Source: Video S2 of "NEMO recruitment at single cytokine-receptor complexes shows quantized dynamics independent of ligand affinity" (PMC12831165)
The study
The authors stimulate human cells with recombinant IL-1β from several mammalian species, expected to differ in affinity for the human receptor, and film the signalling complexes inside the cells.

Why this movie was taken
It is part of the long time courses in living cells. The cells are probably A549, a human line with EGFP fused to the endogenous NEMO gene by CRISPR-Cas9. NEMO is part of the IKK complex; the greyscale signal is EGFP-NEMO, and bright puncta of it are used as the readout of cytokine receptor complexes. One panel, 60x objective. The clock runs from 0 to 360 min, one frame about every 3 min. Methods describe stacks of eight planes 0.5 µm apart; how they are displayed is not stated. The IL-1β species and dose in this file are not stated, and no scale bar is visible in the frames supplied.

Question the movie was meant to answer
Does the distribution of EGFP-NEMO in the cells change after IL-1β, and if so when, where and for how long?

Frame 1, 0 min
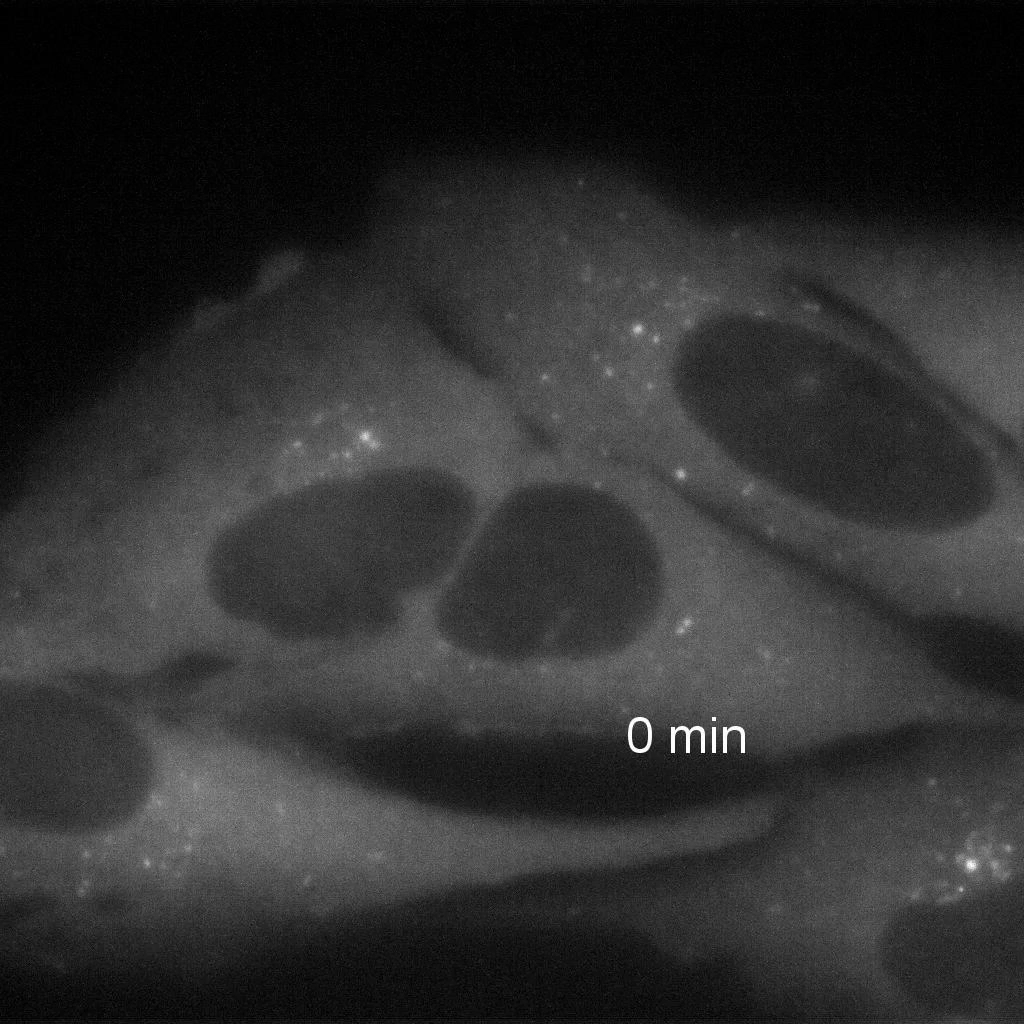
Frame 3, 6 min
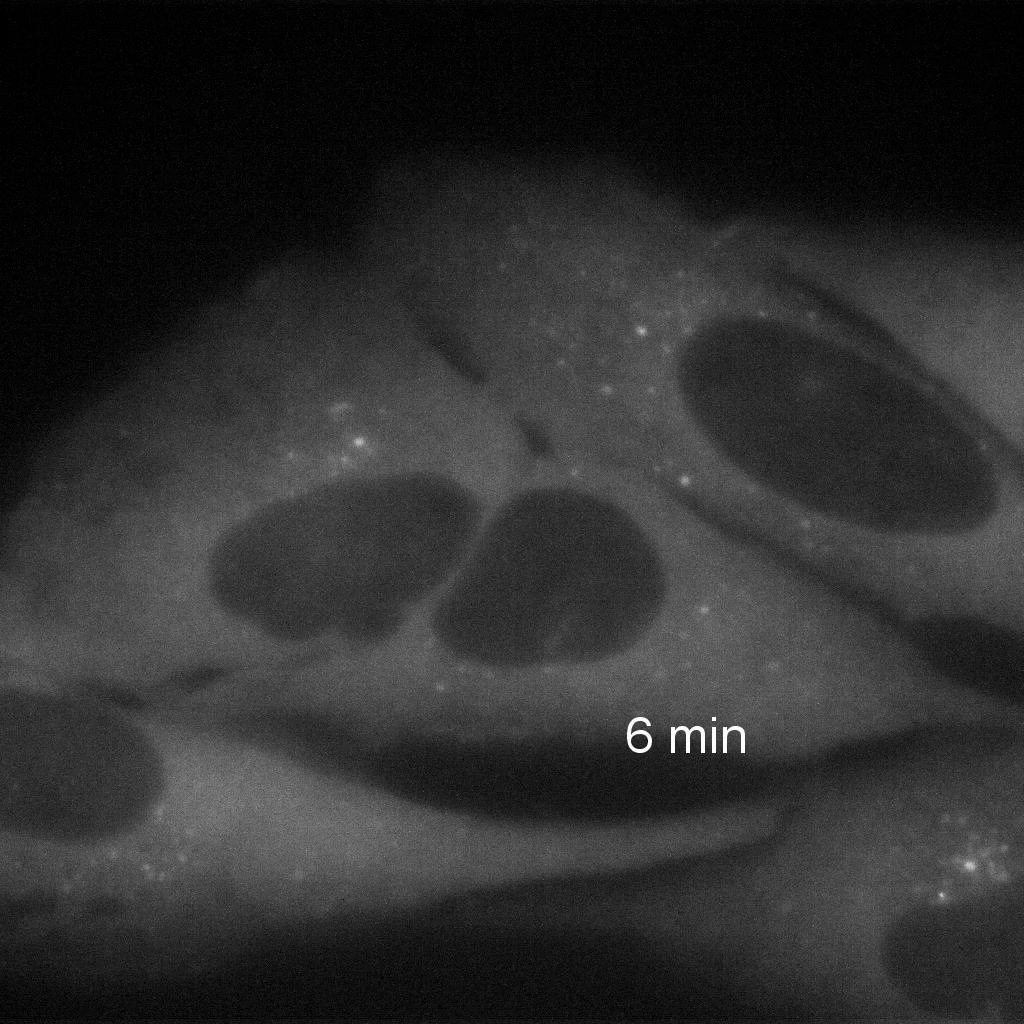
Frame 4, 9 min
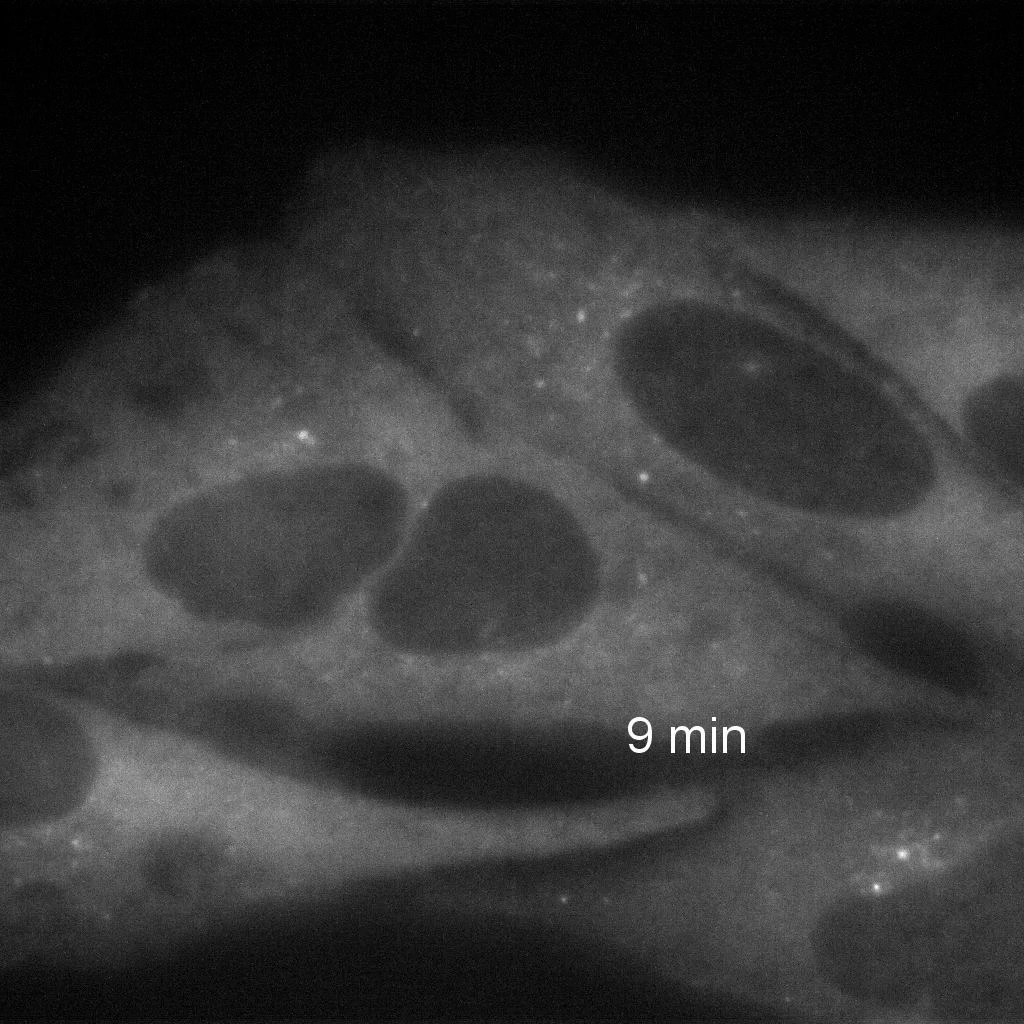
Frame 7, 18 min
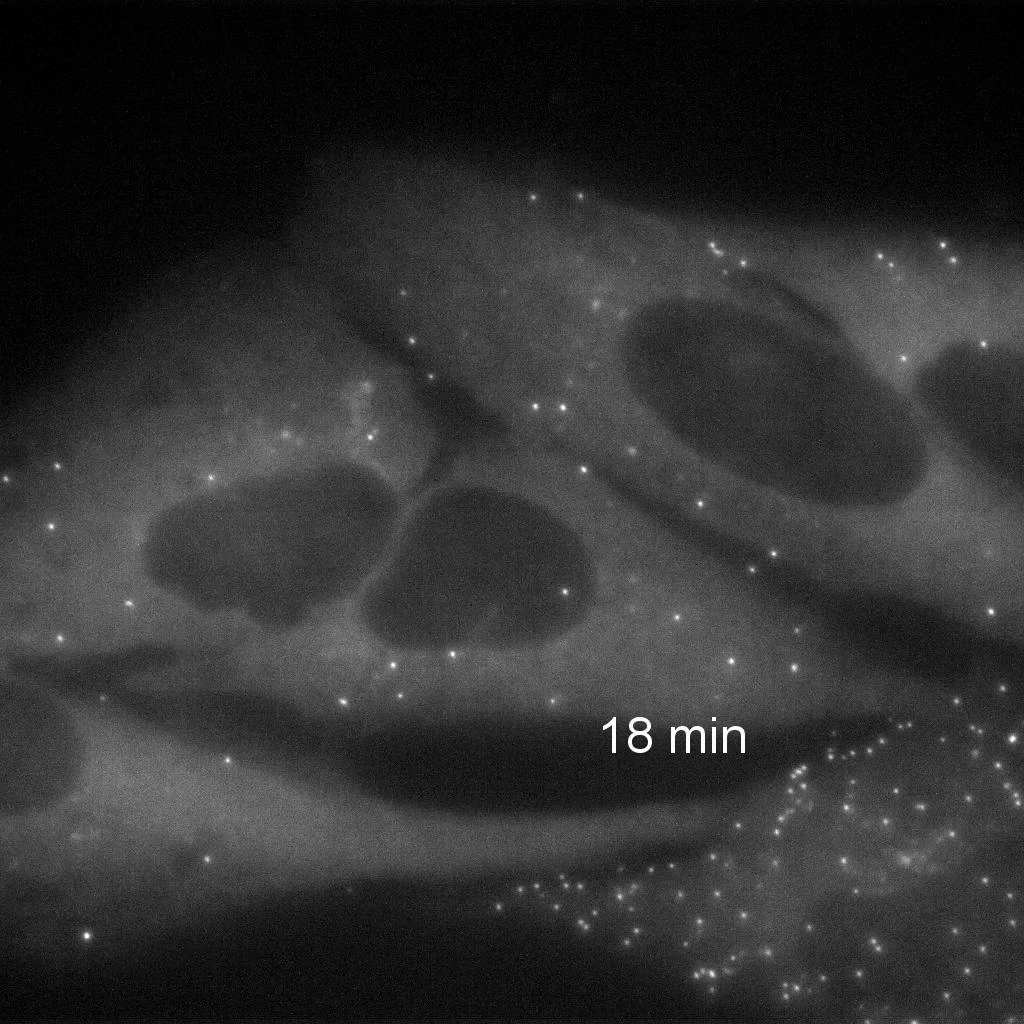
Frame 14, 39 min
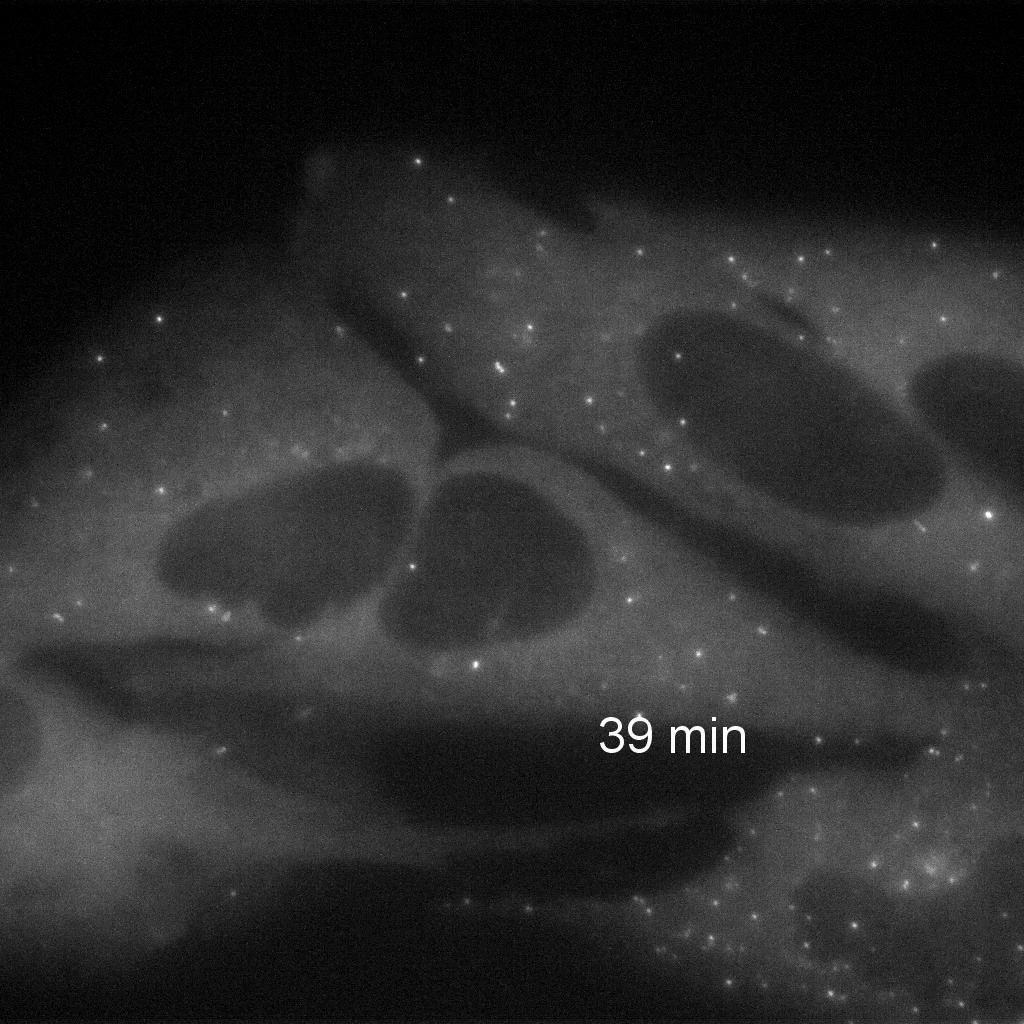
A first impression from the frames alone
One cell assembles a dense NEMO punctum field in one 3 min step while neighbours build up slowly. Seen: about 50 puncta at 12 min in the lower-right cell, against about 15 in each neighbouring region, which keep gaining until about 30 min. This cell's diffuse NEMO is no brighter and it is only partly in view. Inference: response speed and size are set upstream of NEMO supply, perhaps by surface IL-1R1, IL-1RAcP or MyD88, or by ligand access. The difference is in onset steepness as well as plateau, which a simple difference in receptor number may not explain alone.

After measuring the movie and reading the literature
One cell forms many more IL-1 signalling spots
In a film of human cells given the inflammatory signal IL-1, one of five neighbouring cells forms signalling spots far more densely than the others within minutes; that it also starts proportionally faster is not established, and such cell-to-cell differences have already been described.

The film shows living human cells, probably A549, in which NEMO carries a green tag and gathers in spots where IL-1 receptors signal. The claim was that one cell answers faster than its neighbours, and that something upstream of NEMO sets response speed.

What could not be tested comes first: receptors and adaptors in these cells, ligand flow, separate focal planes and further cells. The cause therefore stays open.

What is seen is a large difference in size, in 1 of 5 cells. At 12 min the lower-right cell has 49 spots outside its perinuclear cluster, the central cell 11 and the upper cell 7, although the lower-right cell shows the smallest area of these three. Per area it leads by about ten-fold at 12 min and five- to six-fold at peak. Changing the outlines does not remove this, and planted spots of realistic brightness are recovered in every cell. Over nuclei there are 8 spots against 1 in nearly four times the area, so cell height is unlikely to explain it all.

A steeper onset is not established. The cell has reached 64% of its own peak at 12 min, against 13-36% elsewhere, but cell by cell none of four neighbours differs significantly at the two lower thresholds. Two differ at the highest, which is biased: spots in the lower-right cell start equally bright but dim sooner, and fall below the cut. That earlier dimming is itself unexplained.

Nor can NEMO supply be excluded by greyness alone. The cell's cytoplasm is dimmer, but its nucleus is about as grey as the others', and widefield brightness depends on thickness. There is simply no sign of excess NEMO.

The likeliest explanation is ordinary variation in receptor or adaptor content. The paper finds the co-receptor IL-1R3 limiting in A549 and very unevenly distributed. Local ligand delivery is less likely, because neighbours' spots do not thicken towards this cell, though that test rests on few spots. A different ubiquitin state could account for the dimming and remains untested. My toy cascade only shows that receptor numbers can change both size and timing.

The outlier does not repeat: in the U2OS film 4 of 4 countable cells rise together, in a different cell line.

The paper plots widely spread single-cell traces, including for A549, without discussing this cell. The nearest paper, from the same laboratory, already attributes response heterogeneity mainly to receptor-level complexes. What is left is one clear example. Many filmed cells stained afterwards for IL-1R1, IL-1R3 and MyD88 would show whether speed varies apart from size.

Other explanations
1. Cell height/z coverage (about 0.1). For: the cell looks spread and its cytoplasm is dimmer. Against: over nuclei, 8 spots in 23,547 px against 1 in 89,238 px over three other nuclei at 12 min (binomial p=3e-5), still 12 against 4 at 30 min, more than one missing membrane would give. Planes cannot be separated in this file.
2. Uneven ligand arrival (about 0.1). Against: no density gradient in neighbours with distance from the cell (0.41, 0.34, 0.35, 0.57 per 10,000 px at 12 min), though the nearest band holds one spot; the difference persists at peak. The test is weak.
3. Different ubiquitin/deubiquitinase state or clone/cell-cycle state (about 0.15). For: faster dimming of spots. Untested.
4. Detection artefact (below 0.05). Against: injections and region-jitter test.

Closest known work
Nearest: PMC12334592 (opened by passages), same laboratory, IL-1 on U2OS EGFP-NEMO/RelA cells. Same: single-cell NEMO spot numbers vary, and heterogeneity in cytokine responses is attributed mainly to receptor-level complexes and low receptor numbers. Differs: U2OS, not A549; I found no same-cell receptor measurement in the passages read. Left as new: only one illustrative A549 cell.
PMC12831165 (source, opened): same data type, plots the spread.
PMC10561168 (opened by passages): only reference-list hits returned, so no claim rests on it.
PMC8105725 (abstract only): MyD88 oligomer-size threshold; not tested here.

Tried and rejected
Threshold 6 counting (noise). Counts including pre-existing perinuclear clusters. Threshold 30 as proof of steeper onset: biased by earlier dimming in the lower-right cell. Diffuse grey as a NEMO concentration: confounded by thickness. My earlier statement that spots are equally bright is kept only for 12 min. The 10 s film at threshold 7 was noise, recounted in a check. Eight searches, not ten as first written; the laboratory's earlier stochastic-pooling paper did not come up and was not read.

